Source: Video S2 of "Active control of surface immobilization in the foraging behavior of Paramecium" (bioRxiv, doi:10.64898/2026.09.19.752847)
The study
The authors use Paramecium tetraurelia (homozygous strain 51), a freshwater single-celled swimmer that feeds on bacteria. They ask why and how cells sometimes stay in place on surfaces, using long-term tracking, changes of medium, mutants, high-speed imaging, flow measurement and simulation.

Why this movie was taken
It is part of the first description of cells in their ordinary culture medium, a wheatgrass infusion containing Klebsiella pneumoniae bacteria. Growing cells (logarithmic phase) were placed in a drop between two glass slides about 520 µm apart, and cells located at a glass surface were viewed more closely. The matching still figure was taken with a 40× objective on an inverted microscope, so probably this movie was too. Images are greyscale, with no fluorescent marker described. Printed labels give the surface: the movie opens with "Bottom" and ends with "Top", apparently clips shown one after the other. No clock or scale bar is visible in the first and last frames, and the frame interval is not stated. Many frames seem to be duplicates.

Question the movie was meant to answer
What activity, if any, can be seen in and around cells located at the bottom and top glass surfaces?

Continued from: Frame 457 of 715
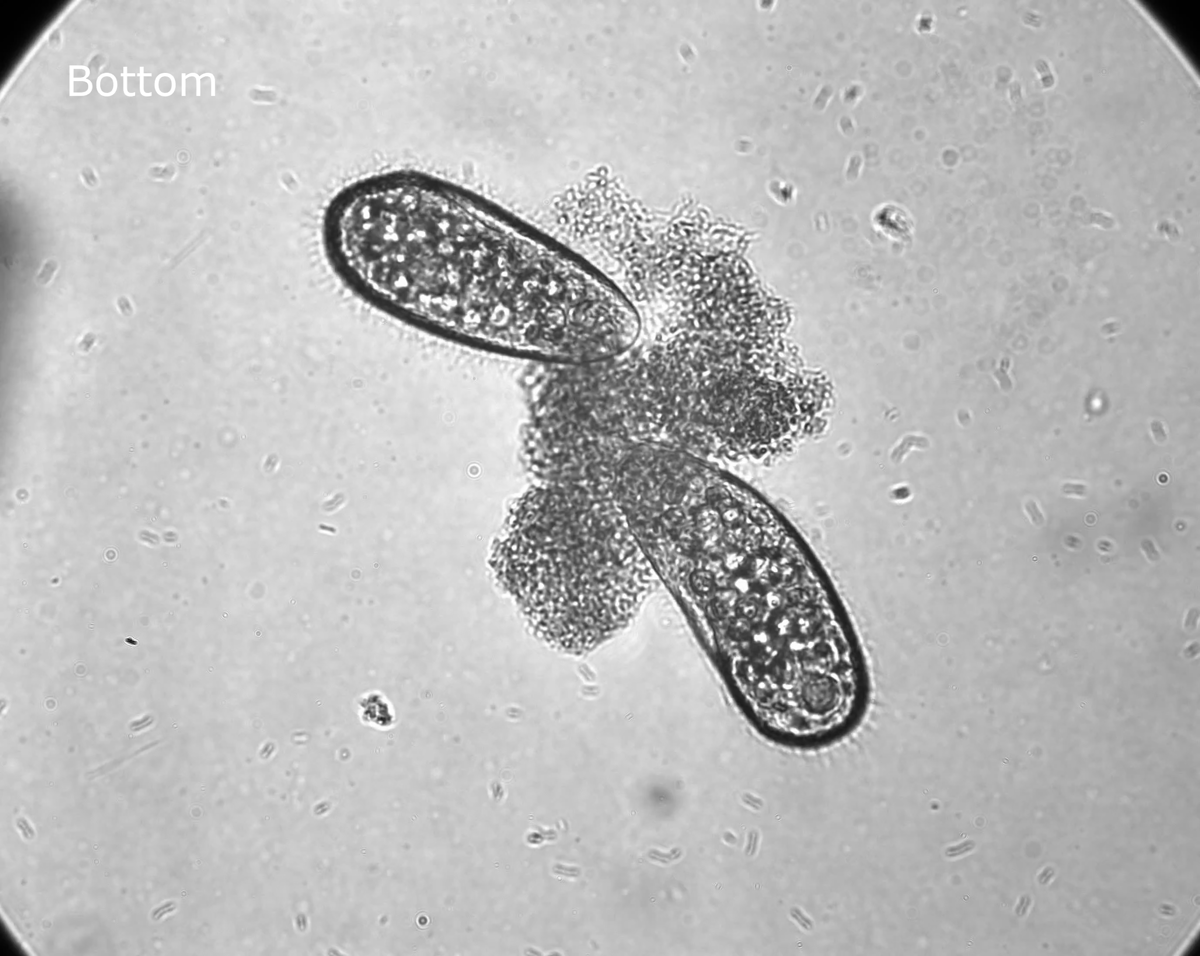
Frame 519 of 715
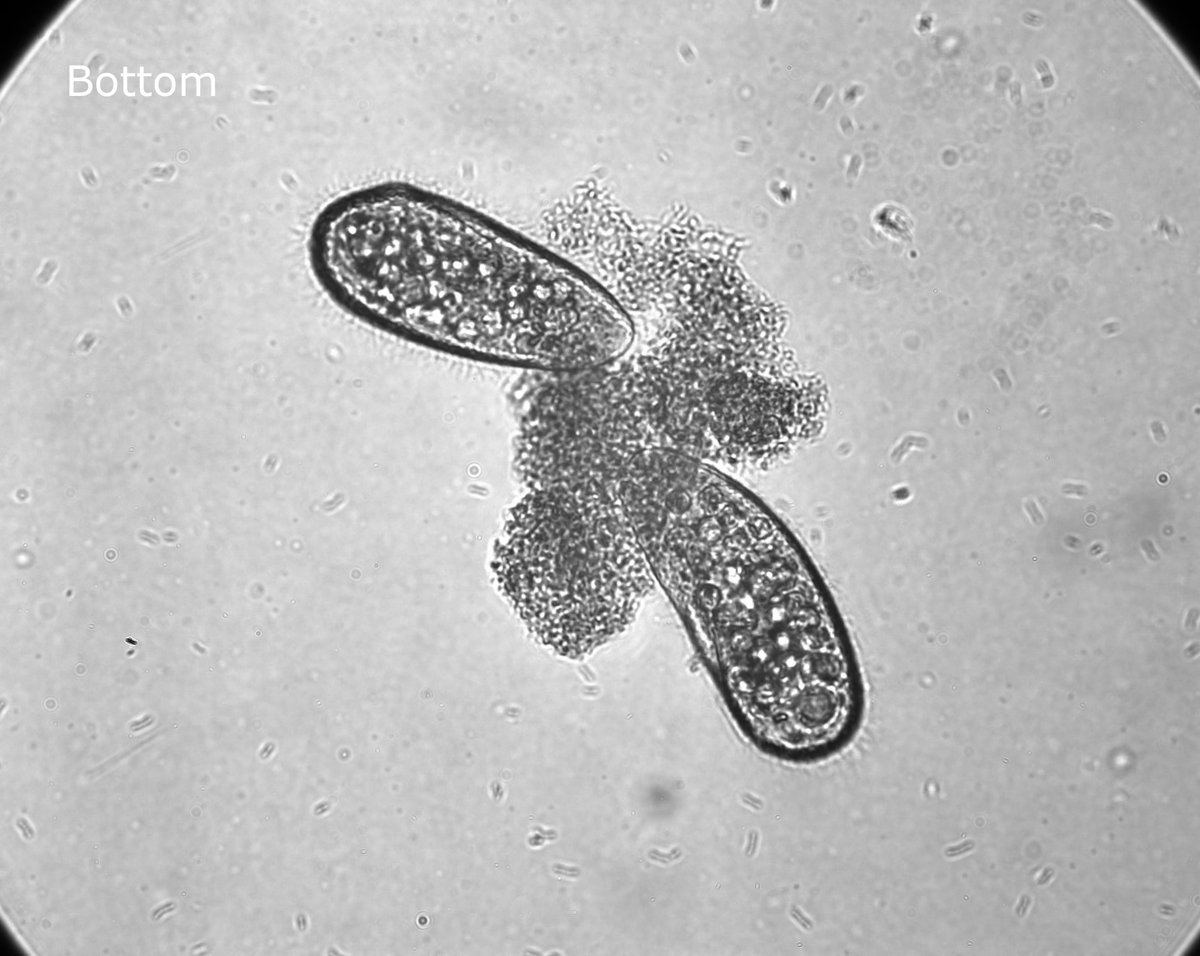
Both *Paramecium* keep their anteriors at the mass while the fluid around them is drawn steadily inward, so holding here again coexists with active cilia. A granular fragment starts slowly, roughly two-thirds of a body length away, then speeds up toward the notch between the mass and the lower cell's flank, where it is lost from view. A small loose rod also drifts toward the mass at a more even pace, while nearby rods stay fixed. The fragment's acceleration near the cells is what locally driven inflow predicts. Its movement begins well before two swimmers pass close by, although those could have added to the final rush.

The upper cell shifts by about 5% of its length, mostly early, and the lower cell and the nearest lobe of the mass shift about half as far or less, while the far lobe stays almost still. The mass is therefore probably a soft, tethered anchor that deforms under the cells' thrust. Vacuoles rearrange, as expected with cyclosis, but the lower cell's large posterior vesicle persists with no visible emptying. Bacteria-sized material is being brought near the mouths, though no uptake is seen.

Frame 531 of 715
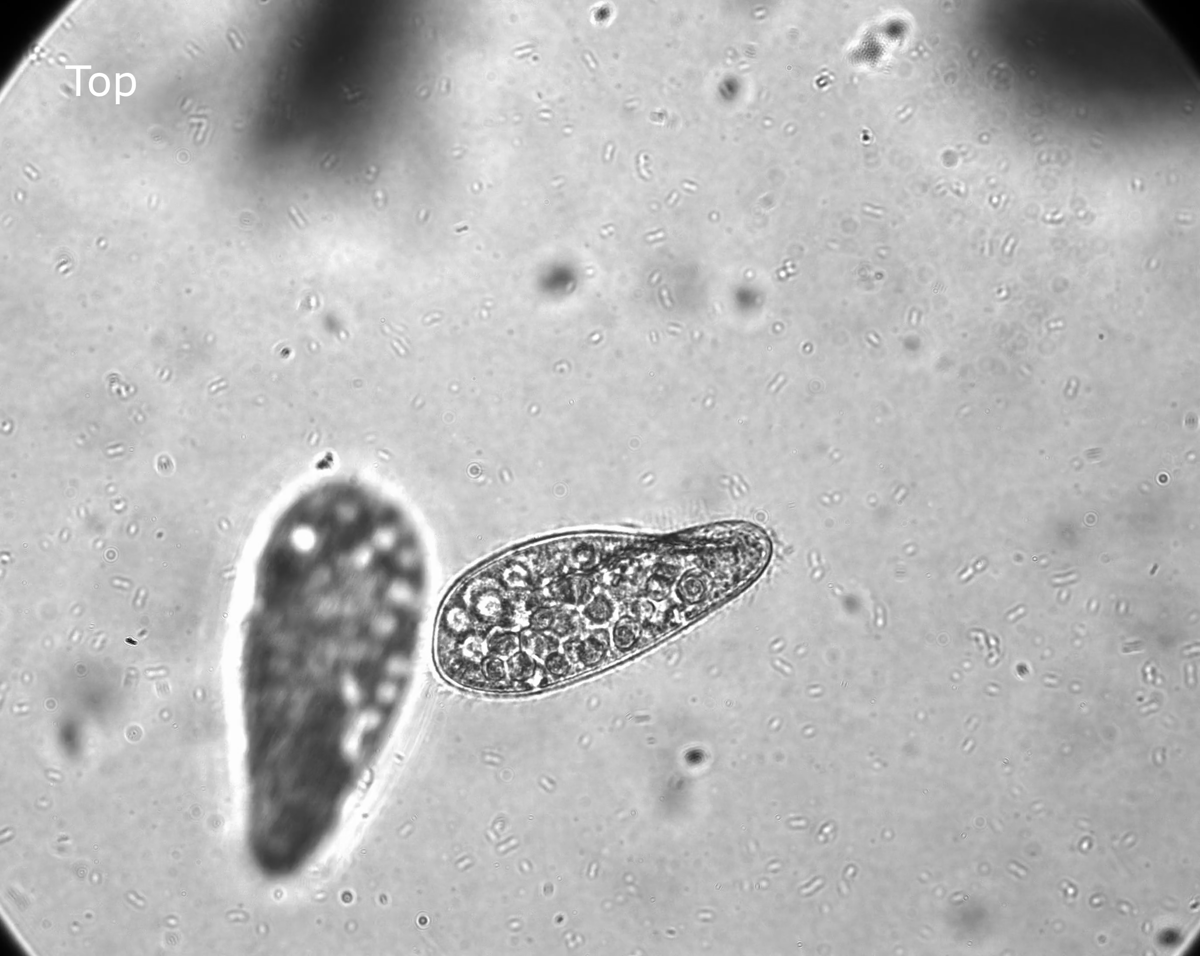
The movie cuts from the bottom glass to the top one, where a single *Paramecium* holds station while its cilia keep pumping. One fragment starts beside the anterior half, travels rearward along the flank and slows beyond the posterior. On the other side a particle drifts steadily backward, while nearby rods stay fixed. This two-sided transport fits forward-swimming ciliary beating on a restrained cell. It is under way before a swimmer reaches the cell's rear, although passing wakes could add to it.

*Paramecium* is denser than water, so settling cannot explain hold on a ceiling; adhesion or thrust toward the glass is more likely. No large clump lies at its narrow anterior, where the dark fold is probably the oral groove, so such debris is not needed here either.

Two blurred cells pass, narrow end first, one close behind the resident, without visibly dislodging it. Its vacuoles largely keep their arrangement, so any cyclosis is slow compared with the external flow.

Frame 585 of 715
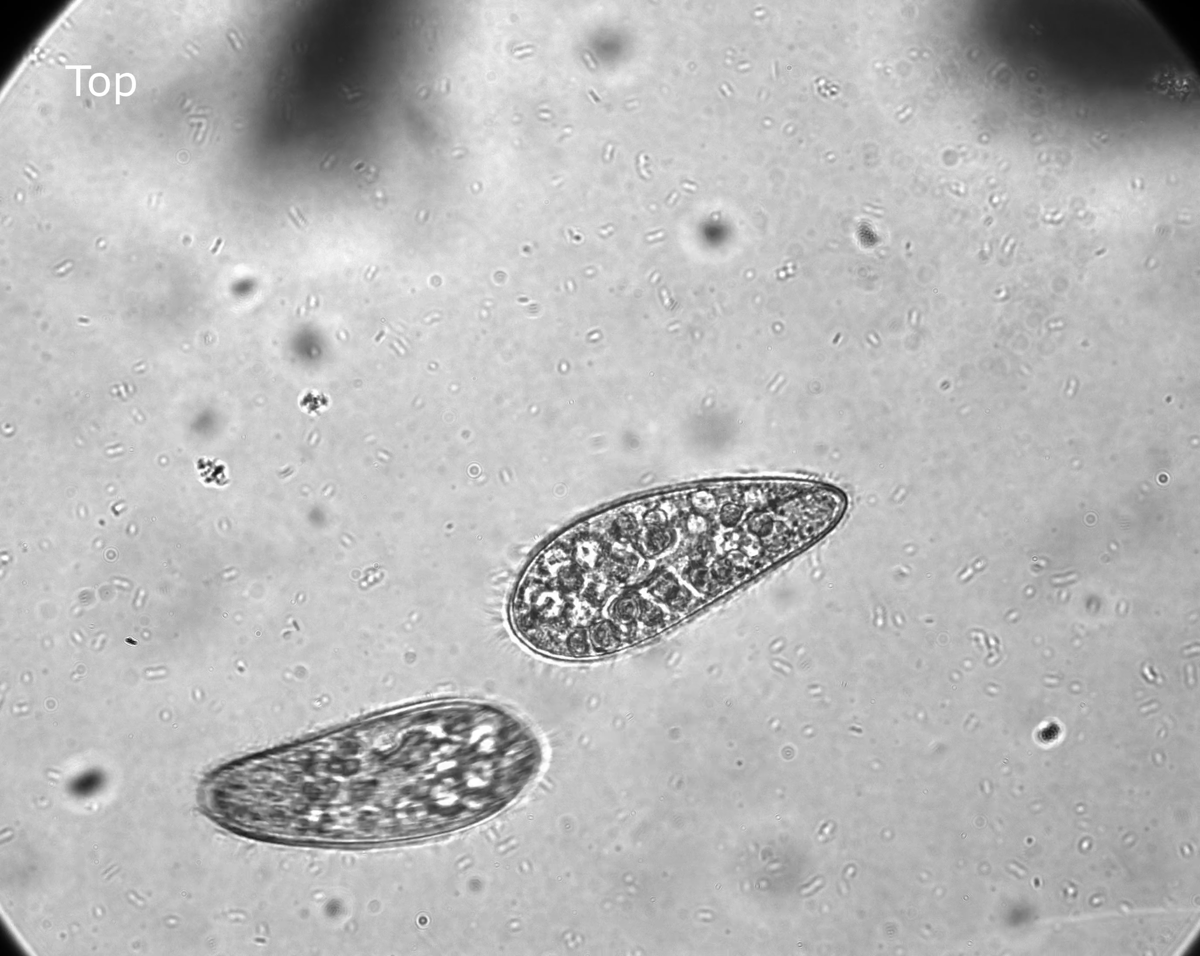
The top-surface cell proves to be loosely held: it creeps and turns while its cilia keep pumping. It advances anterior-first by about a fifth of a body length, mostly early, while its heading swings by about 12°. It then nearly stalls, and finally slips forward again and swings back by about 7° as a nearly focused swimmer passes, whose wake may contribute. The oral fold shifts across the cell and is partly lost by the end, and the visible vacuoles change, suggesting a slow roll about the long axis, although cyclosis may also contribute. Rigid adhesion therefore looks unlikely; ciliary thrust toward the glass or a weak, yielding contact would allow this motion.

A two-part aggregate, probably bacterial, maps the current. It starts well to the side, approaches, accelerates past the flank, then slows behind the posterior. Its parts separate, with the one nearer the cell initially moving faster, as expected in the velocity gradient of a local ciliary flow. This rush precedes the swimmer's arrival, so the resident is the likely driver.

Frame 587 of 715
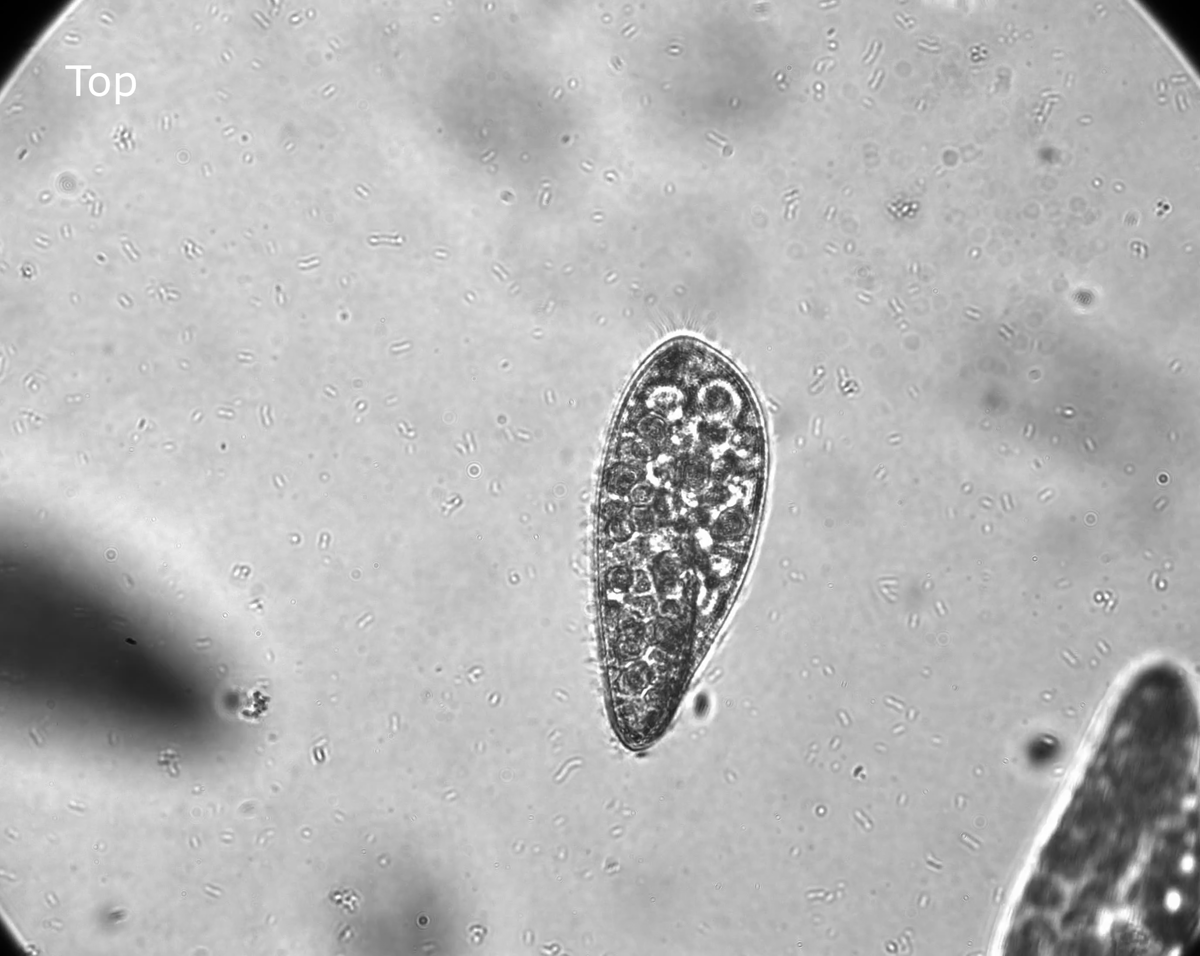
The movie cuts to a second field at the top glass, so the new cell and its heading are not a response by the previous resident. A single *Paramecium* lies here with pellicle and vacuoles sharp along most of its length, suggesting that it lies nearly parallel to the ceiling. Longer cilia at the broad end, probably the caudal tuft, mark the posterior, and the dark fold running from the narrow end toward mid-cell is probably the oral groove margin.

Only a small particle is near the anterior, fixed or drifting, with no large clump, so if this cell holds it would be a second ceiling case without one. Crowded vesicles, probably mostly food vacuoles, point to earlier feeding. A large, clear-looking vesicle near the posterior could be a contractile vacuole, but only filling and emptying would show that. The dark blurred body nearby is probably a cell swimming below the glass, the fainter shadows could be cells or stationary objects farther away, and another cell lies partly in view. Holding, beating and flow remain untested here.

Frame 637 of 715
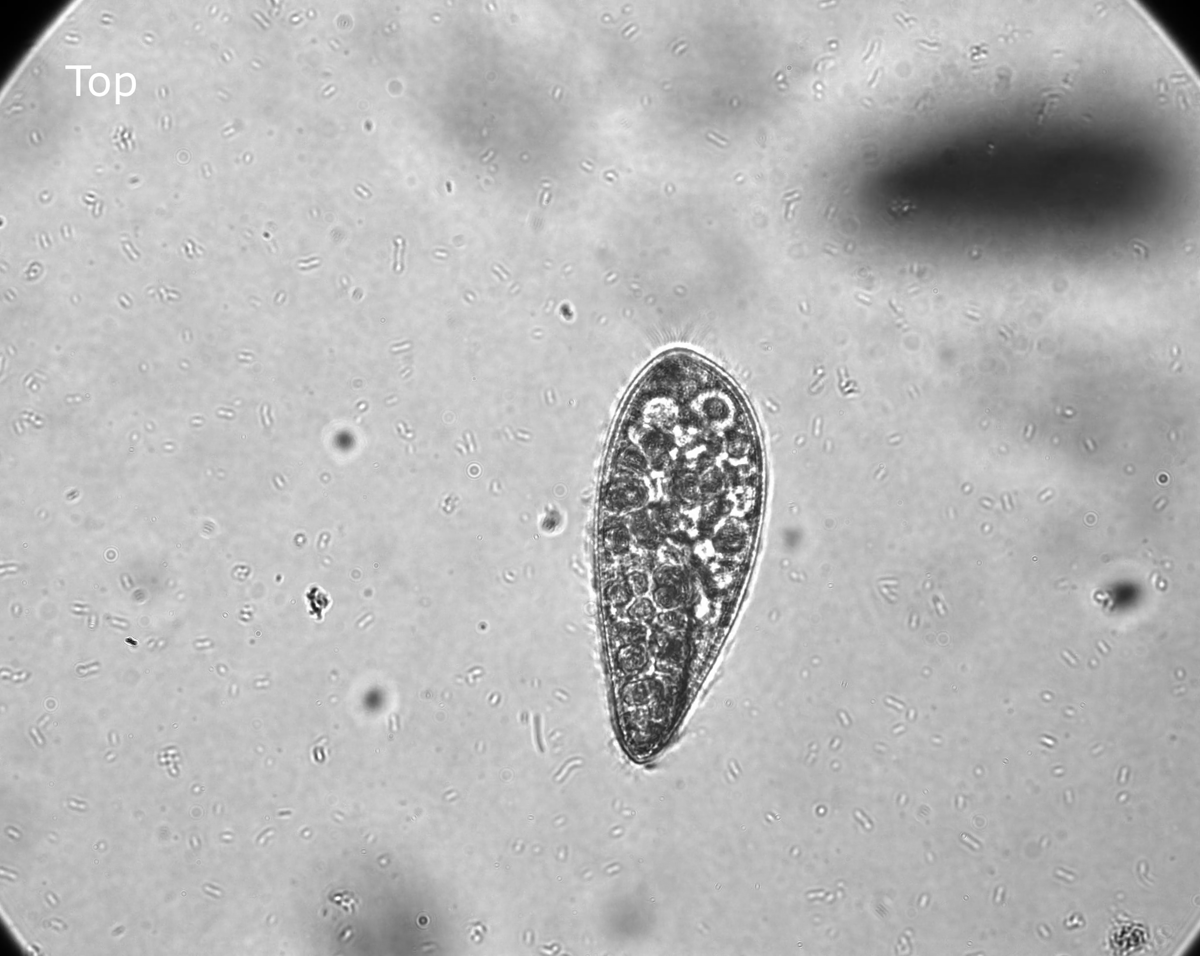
This *Paramecium* holds on the ceiling while its cilia keep pumping, a second top-glass case without a large clump. The particle first seen near its anterior runs back along the flank at once, passes the posterior, then moves away in ever shorter steps, as expected of a ciliary jet weakening with distance. Suspended particles on both sides drift rearward, curving inward on one side and outward on the other, while rods stay fixed. A sharply focused aggregate lags behind the defocused particle that began beside it, which fits stronger wall drag at the glass.

Three swimmers come close without dislodging the cell. It slips forward only near the end, by about 4% of its length. The slip begins while no swimmer is close, before another blurred cell enters, so the cell's own propulsion against a yielding hold is the likelier cause than a wake. Vacuoles rearrange modestly; the large clear vesicle never visibly empties, weakening the contractile-vacuole idea. Several faint shadows never move, so they are not swimmers but distant stationary objects or dirt.

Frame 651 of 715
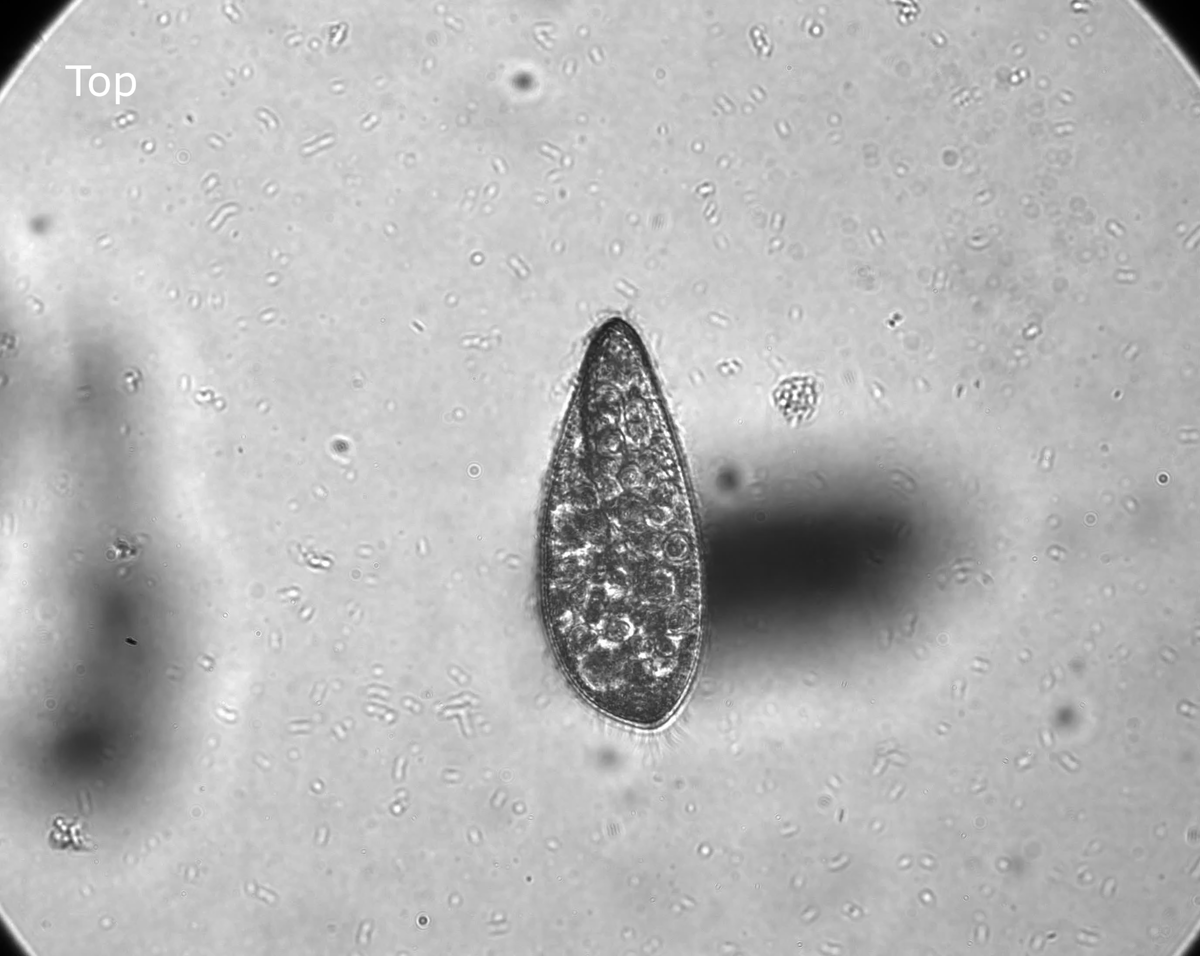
Ciliary transport now spans the whole resident *Paramecium* while it keeps its station on the ceiling. A long, loose rod, probably a bacterium or short chain, travels along one flank from beside the anterior to level with the posterior, while shorter rods stay fixed. A denser particle passes the posterior and then slows behind it. A defocused particle farther out moves inward and rearward faster than a sharp aggregate near it, again fitting wall drag. The rod bypasses the cell, so being drawn into the current does not guarantee capture.

One blurred swimmer passes close behind the rear without moving the resident. A second then crosses, and as it goes by the resident slips anterior-first by about 2% of its length, so a wake may have helped. The large clear vesicle again persists.

The movie then cuts to a third top field. Another single cell, with its probable oral groove fold at the narrow anterior, lies near a rounded aggregate but not against it. Large blurred bodies lie out of focus below it, swimming or at rest; its hold and flow remain untested.

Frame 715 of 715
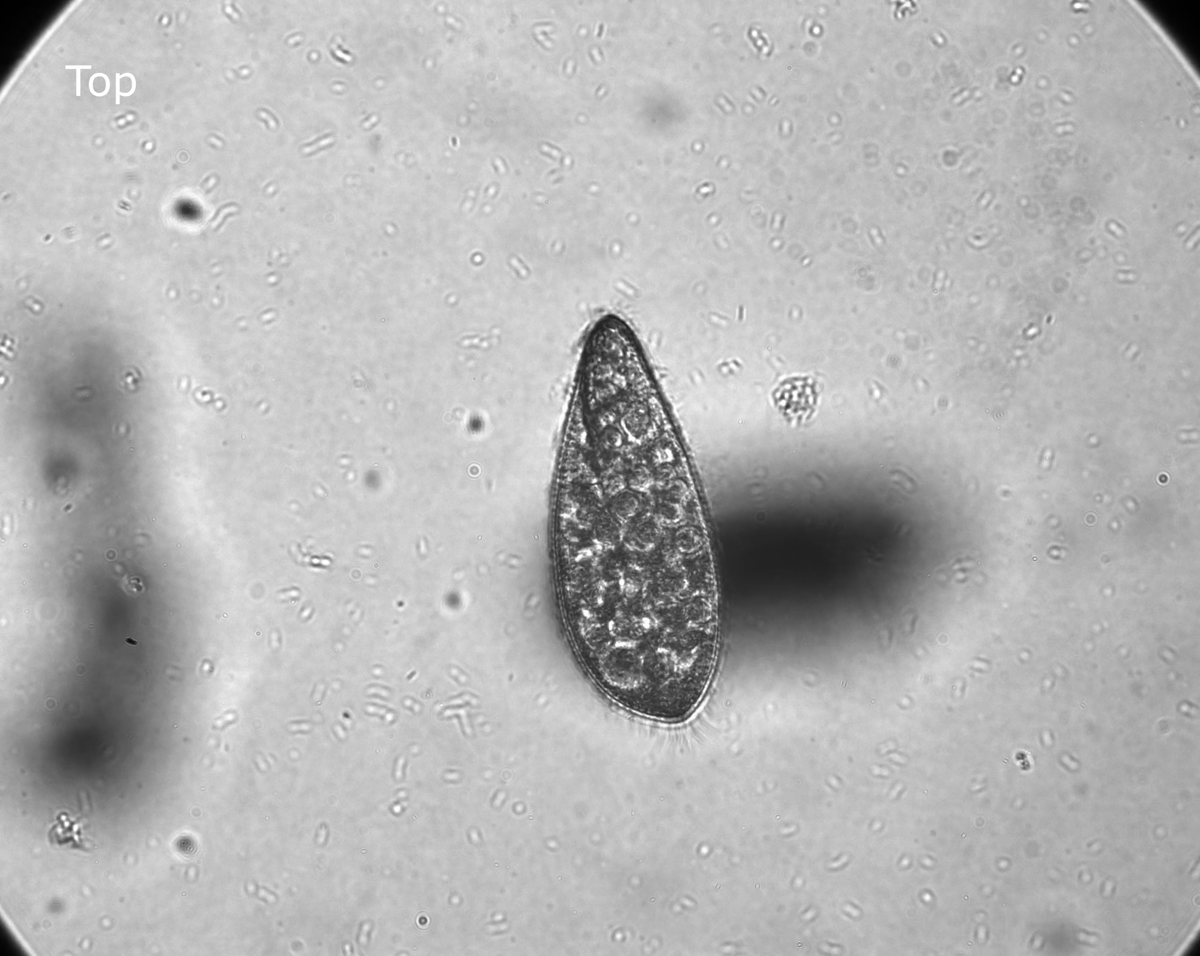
This third ceiling *Paramecium* also holds with its cilia pumping, but it pivots slightly. Its posterior swings sideways by about 4°, a displacement several times that of the anterior. The turn builds gradually, with about half of it complete before the closest swimmers arrive. Restraint is therefore probably strongest near the anterior, though unequal ciliary thrust could also turn it.

One defocused particle traces the discharge: it starts beside the flank, moves rearward and outward, then slows with distance. Another approaches from ahead and to one side. The rounded aggregate stays fixed while particles pass, so it is probably stuck to the glass. Swimmers close by do not dislodge the resident, even one that passes across its image. Vacuoles change neighbours while the oral fold keeps its place, favouring cyclosis over rolling.

The large dark shadows hardly move, so they are not swimmers; they may be distant debris or resting cells. On both surfaces, then, lingering cells keep driving currents that could renew bacterial supply, although ingestion was never seen.

